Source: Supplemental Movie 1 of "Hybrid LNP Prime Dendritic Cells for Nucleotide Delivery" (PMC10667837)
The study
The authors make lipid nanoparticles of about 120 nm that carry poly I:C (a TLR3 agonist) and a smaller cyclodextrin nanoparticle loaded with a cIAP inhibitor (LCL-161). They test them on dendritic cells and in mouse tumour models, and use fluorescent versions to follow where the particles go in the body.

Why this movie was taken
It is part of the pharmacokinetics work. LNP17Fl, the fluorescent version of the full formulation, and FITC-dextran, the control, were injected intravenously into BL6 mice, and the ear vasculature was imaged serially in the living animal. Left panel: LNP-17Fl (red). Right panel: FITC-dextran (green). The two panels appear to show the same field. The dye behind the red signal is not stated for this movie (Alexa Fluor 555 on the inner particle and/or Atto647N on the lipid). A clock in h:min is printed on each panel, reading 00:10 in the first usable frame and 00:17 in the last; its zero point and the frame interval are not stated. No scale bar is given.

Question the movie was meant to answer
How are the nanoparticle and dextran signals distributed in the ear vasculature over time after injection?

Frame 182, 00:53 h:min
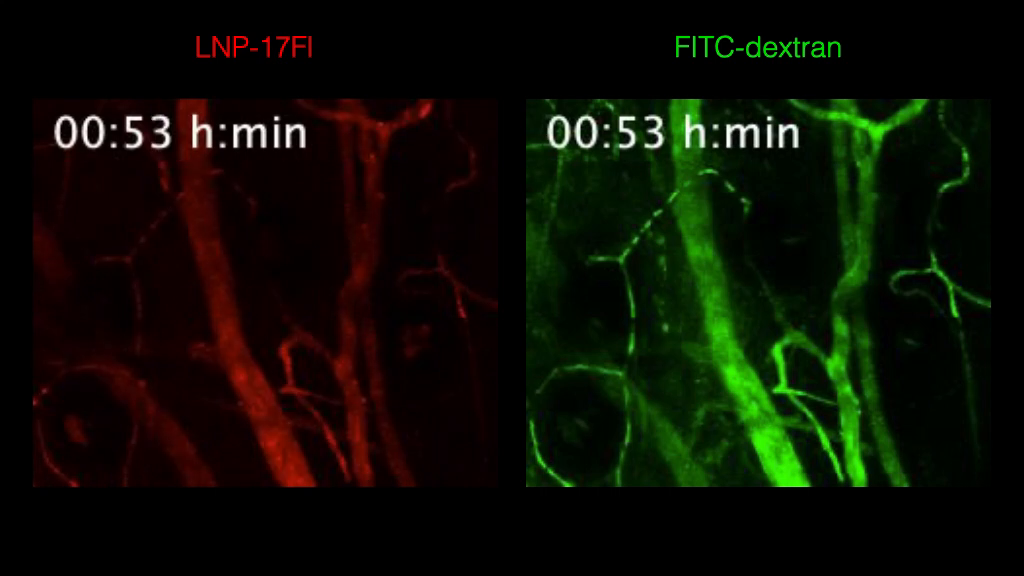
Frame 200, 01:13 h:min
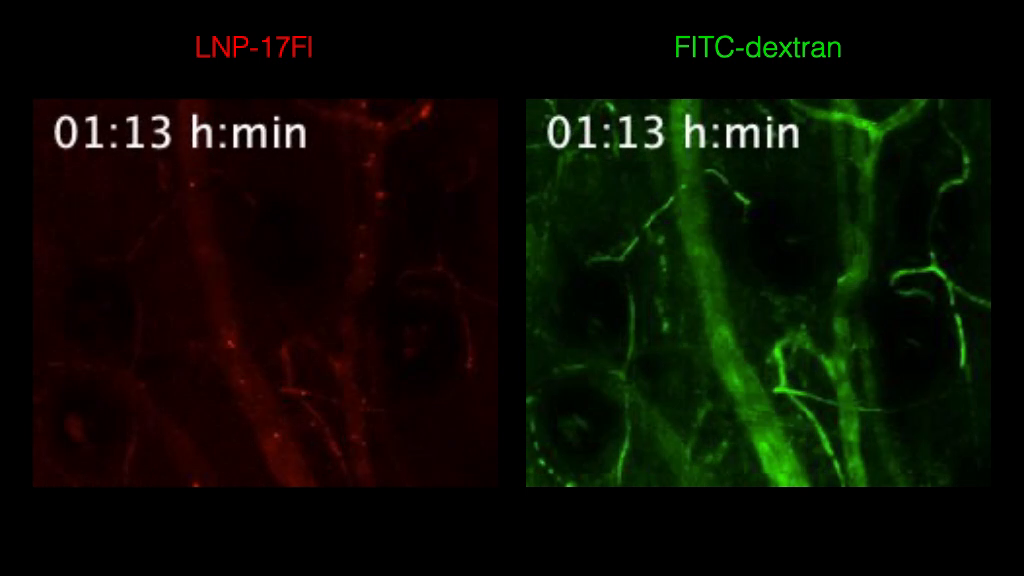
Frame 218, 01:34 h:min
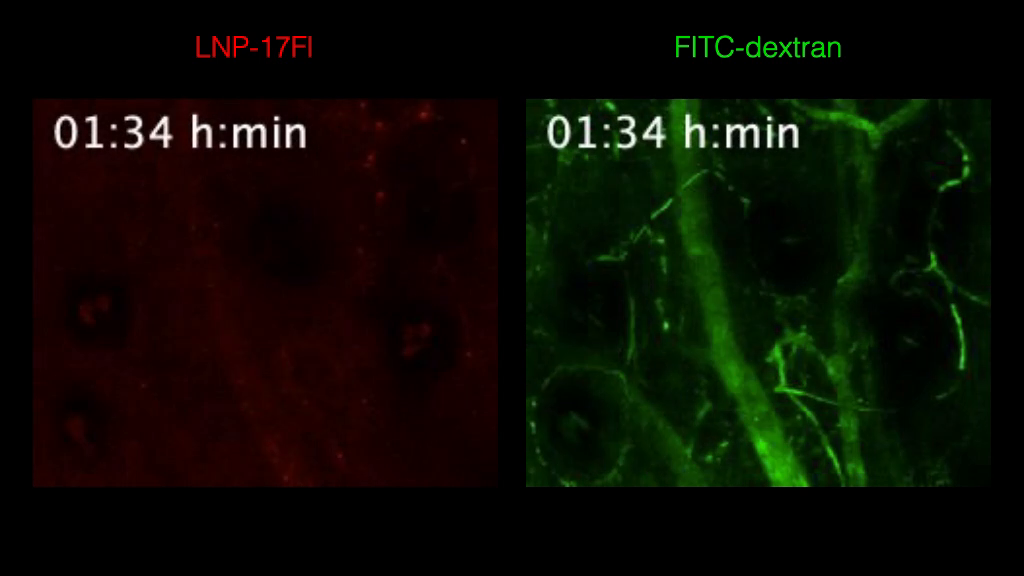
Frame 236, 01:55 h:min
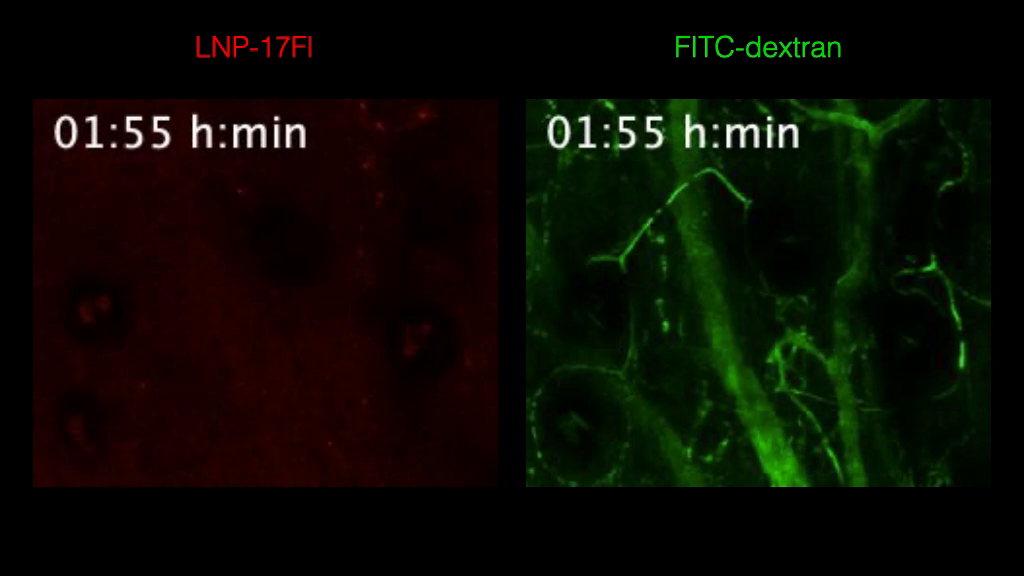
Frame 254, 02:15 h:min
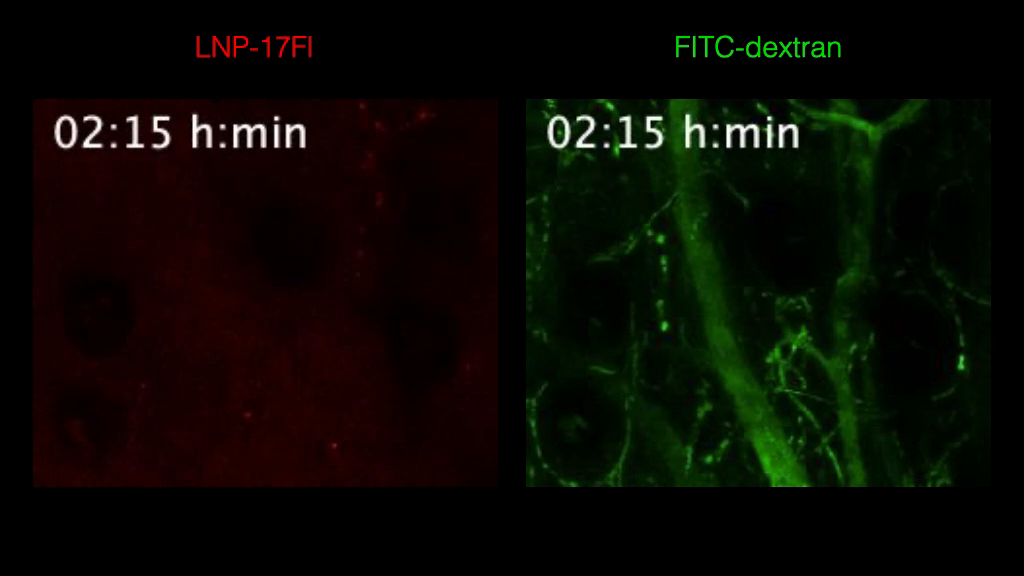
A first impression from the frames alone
Fixed perivascular cells probably take up dextran for two hours but show no clear LNP uptake. Seen: dextran-bright grains are absent or barely above haze at 00:00-00:06, are clear by about 00:53, and stay in place. They brighten while plasma dextran falls, and outlast the capillaries. No clear LNP signal appears in them, although LNP filled the adjacent trunk. Established: perivascular macrophages in mouse ear take up large dextran from blood. Inference: these cells sample dextran across the vessel wall but not the intact particle, which would be a size or surface filter at single-cell scale. LNP plasma exposure was shorter and its detection probably lower after 00:25, so absence of signal is not proof of exclusion. The row could follow an unseen capillary or nerve.

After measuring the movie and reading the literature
Dextran-filling grains beside ear vessel lack nanoparticle signal
In one live mouse ear, five fixed spots beside a large vessel slowly filled with injected dextran over two hours and none showed measurable lipid-nanoparticle dye; the filling resembles a skin macrophage already described, and the missing nanoparticle signal does not show that the particle is excluded.

A row of grains lies in the tissue beside a large ear vessel. The deciding tests, a cell label and nanoparticle imaging at equal exposure and high gain, cannot be run on this movie. There is one recording, replayed in loops, of one ear.

Five of five grains fill with dextran. Their mean contrast rises from 2 to 86 between 00:01 and 02:15 while the trunk falls from about 240 to 55. Raw brightness rises 1.6- to 3.6-fold and random sites stay flat. Nothing jumps when a capillary arc comes into view near 00:24, so focus is an unlikely cause. Two grains are faintly visible from the first minutes.

This fits established biology. PMC4961461 filmed sessile perivascular macrophages of mouse ear filling with intravenous dextran over hours and tied the uptake to the mannose receptor. I infer the same cells; nothing here labels them.

None of the five shows nanoparticle dye: mean red contrast -0.4, null range -0.6 to +1.0. The channel could see retained dye, since fixed puncta on the right-hand vessels average 15 at 02:15. Across the field, 2 of 29 dextran-filling sites are red-positive, both at vessels. A lower-left cluster of seven leans red-positive (0.68) but stays within its local null.

One positive site changed my argument. It is the closed end of a capillary and it too brightens in green as plasma falls, so slow filling alone does not exclude a stalled vessel. It does carry red at about 5% of its green. The row, at that ratio, would show about 4 counts and shows none. This argues against stalled capillaries, from a single example.

Several measurements weaken the reading of exclusion. Tissue autofluorescence in the red channel halves in one step at frames 157-158, so settings or display changed. Spots below 5 counts are often missed. Equal uptake would predict roughly 19-45 counts, but saturation and display scaling make that soft. The red dye is on the lipid. Dextran was already present when the nanoparticle arrived, and the paper sees cell uptake in tumours at 4 h, after this movie ends.

A size filter is not supported. The known dextran-positive macrophages take up 200 nm ligand-coated beads, larger than this particle. Receptor choice, short circulation and low sensitivity suffice.

The paper does not mention the grains; Figure S7 shows the red channel only. What is left as new is a paired non-detection in five grains.

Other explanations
1) LNP uptake present but below detection, later, or dye quenched (about 30%). For: in one step at frames 157-158 tissue autofluorescent spots halve (133 to 63, 128 to 61, 132 to 59), so red settings or display changed; spots under 5 counts are often missed; the 7-grain cluster leans positive; in tumour LNP is in cells at 4 h, after this movie ends. Against: vessel-wall red puncta are plain in the same frames.
2) Size filter (about 10%). Against: the same dextran-positive class takes up 0.2 um OVA-coated beads from blood. Beads carried a receptor ligand and were imaged about a day later, so this does not settle it.
3) Stalled capillary (about 8%). Against my earlier argument: one stalled capillary end, (267,433), does brighten in green (1 to 127) while plasma falls, so rising signal alone does not exclude this. But it carries red at about 5% of green (6.5/127); that ratio predicts about 4 in the row, against -0.42.
4) Focal drift (about 7%). For: capillary arc appears near 00:24 and follicles change look. Against: no step in the grains, and nearby capillary contrast falls or stays flat over the same hours. No z-stack to test it directly.
5) Leak along a nerve or lymphatic (about 5%). Against: discrete clumps while haze falls 48 to 17.
6) Order of dosing: dextran is in the vessels at 00:00, LNP appears at 00:08; prior loading cannot be separated.

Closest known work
PMC4961461 (passages read): mouse ear, intravital confocal, intravenous 2 MDa dextran; mostly sessile perivascular cells fill over hours; 90% of CD45+ dextran+ cells are CD64+ macrophages; uptake tied to CD206 and to protrusions through endothelial junctions; they also take up 0.2 um OVA beads. Same: tissue, tracer class, kinetics. Differs: no lipid nanoparticle beside dextran in the passages read. Left as new: only the paired non-detection of LNP dye in 5 grains of one ear. PMC12675291 (passages read): skin capillary-associated macrophages clear vascular debris; no tracer/LNP comparison in those passages. PMC11542019 and PMC10674452: search results only.

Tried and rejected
Three of eight automatic row peaks sat on a capillary and carried early red (mean red 13.8 with them in); dropped. Loops rejected as replicates. The 00:25 red fall rejected as clearance. 'Steady rise excludes a stalled capillary' withdrawn: a stalled capillary end also brightened. Calling (267,433) a two-colour grain withdrawn: the crop shows a capillary end. Searches found no direct LNP-versus-dextran test in skin macrophages.

